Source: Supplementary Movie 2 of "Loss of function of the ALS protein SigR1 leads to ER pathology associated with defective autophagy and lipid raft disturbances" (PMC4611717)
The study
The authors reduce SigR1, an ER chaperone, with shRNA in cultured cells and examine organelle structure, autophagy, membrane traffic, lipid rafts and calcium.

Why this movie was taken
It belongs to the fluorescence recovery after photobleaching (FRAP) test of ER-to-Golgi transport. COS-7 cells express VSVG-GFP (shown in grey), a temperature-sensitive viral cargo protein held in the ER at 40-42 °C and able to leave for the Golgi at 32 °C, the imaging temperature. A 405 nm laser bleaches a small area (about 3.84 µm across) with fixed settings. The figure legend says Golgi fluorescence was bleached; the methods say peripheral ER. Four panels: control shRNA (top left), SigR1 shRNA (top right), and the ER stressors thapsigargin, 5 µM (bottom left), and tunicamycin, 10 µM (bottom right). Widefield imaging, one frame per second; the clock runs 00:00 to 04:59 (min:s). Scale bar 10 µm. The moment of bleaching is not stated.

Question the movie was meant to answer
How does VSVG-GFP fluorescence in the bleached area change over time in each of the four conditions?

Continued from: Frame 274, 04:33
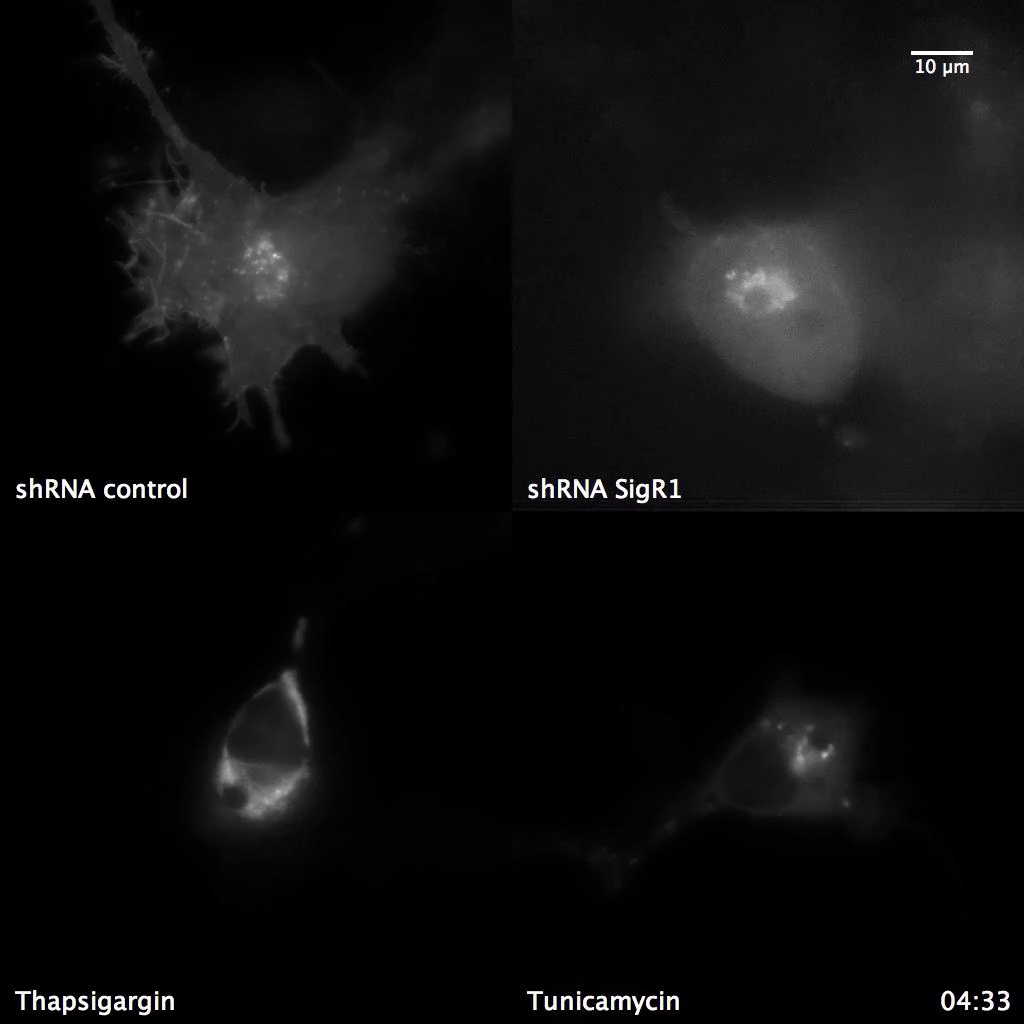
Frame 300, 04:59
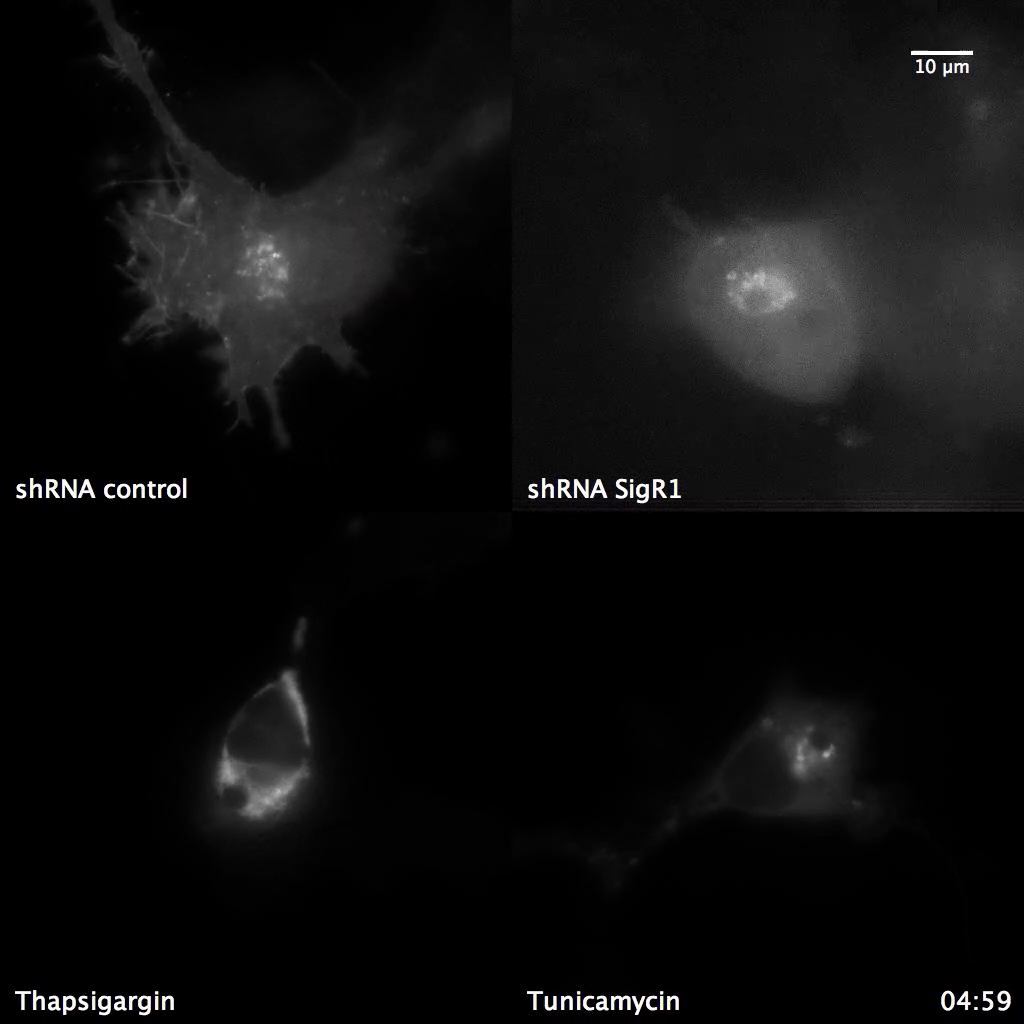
The control Golgi keeps its refilled, punctate cluster almost four minutes after the pulse, having regained somewhat more than half its lost VSVG-GFP signal. The SigR1-depleted hole is now smaller and greyer, with about a third regained, and the membrane along its lower side forms a more complete rim; its filling has nearly levelled off over these last seconds. Because it filled slowly and across its whole width, a focus shift alone is an unlikely cause, but local Golgi exchange still cannot be separated from ER delivery.

The tunicamycin Golgi retains a dark core. The inner of its outlying puncta, visible throughout until then, disappears at about 04:45-04:50 beside its outer neighbour, by fusion, departure or defocus. The thapsigargin hole is still sharp, and that cell's whole outline has barely moved, so general loss of cell activity could explain it as well as a specific export block.

By the end, recovery is fullest in the control, slower and partial after SigR1 depletion, limited with tunicamycin (at most about a sixth) and absent with thapsigargin. One cell each, with unequal Golgi reserves, cannot establish transport rates.

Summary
In these COS-7 cells, VSVG-GFP folds at 32 °C, leaves the ER and concentrates in the Golgi. The control, SigR1-depleted and tunicamycin cells begin with juxtanuclear Golgi-like pools, while the thapsigargin cell holds cargo in a perinuclear crescent that could be ER or crowded Golgi. Up to 00:59 these pools are broadly stable, although a control punctum runs about 4 µm out from its Golgi at 00:09-00:14. The pulse starts at 01:00 in the two drug-treated cells and at 01:01 in the other two, and by 01:04 each cell has a bleached hole about 4 µm across. All four lie beside the nucleus, which favours the legend's Golgi target. In the control, a diffuse veil returns first, and discrete puncta reach the hole's margin by 02:39 and its interior from about 04:15; meanwhile a carrier-like punctum leaves the Golgi at about 03:11 and travels outward until 04:16. The SigR1-depleted hole fills slowly across its whole width from the start. The tunicamycin Golgi remodels around a lasting dark core, and the thapsigargin hole does not fill. New ER cargo and unbleached neighbouring Golgi could both feed recovery.

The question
The movie answers this partly. Signal drops sharply in all four bleached areas. Corrected for overall fading, the share of lost signal regained at 01:23, 02:01, 03:17 and 04:59 is about 25, 36, 49 and 59% in the control; 9, 18, 27 and 35% after SigR1 depletion; 3, 9, 15 and 16% with tunicamycin; and 0-2% throughout with thapsigargin. SigR1 depletion therefore slows recovery here rather than delaying its start. These values come from 8-bit widefield display frames; the tunicamycin Golgi was partly saturated before the pulse, so its share is an upper bound. With one cell each and unequal unbleached reserves, they cannot give ER-to-Golgi rates. Another VSVG-GFP cell, in Supplementary Movie 3, regains about 10% in 19 seconds and 47% by the end: early on it resembles the SigR1-depleted cell, later it falls between the two. The ranking fits slower transport after SigR1 loss without proving it.

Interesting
First, the control recovers in two phases: a fast gain within seconds and a slower one over a minute or more. Diffusion in ER or plasma membrane may precede Golgi refilling. Reversible GFP dark states can mimic a fast phase (PMC4169462), but the thapsigargin hole shows none. I am moderately confident. Confocal FRAP with a Golgi marker, bleaching the whole Golgi with and without an ER-export block, would separate the sources.

Second, the thapsigargin hole keeps its edge for four minutes while the cell outline hardly moves. Depleting luminal calcium reduces ER-to-Golgi transport in other work (PMC4898701), but that alone would not stop diffusion within continuous ER. Cargo may be immobilised, its compartments disconnected, or the cell dying. I am confident of the observation, not the cause. Viability dyes, an ER-membrane marker and FRAP of a freely diffusing ER protein would help.

Third, tunicamycin leaves cargo in a Golgi-like mass that exchanges little. The cargo may have been glycosylated before treatment, or the mass may be partly aggregated protein. I have low confidence in either. Endoglycosidase H or PNGase F assays, Golgi markers and a drug time course could decide.

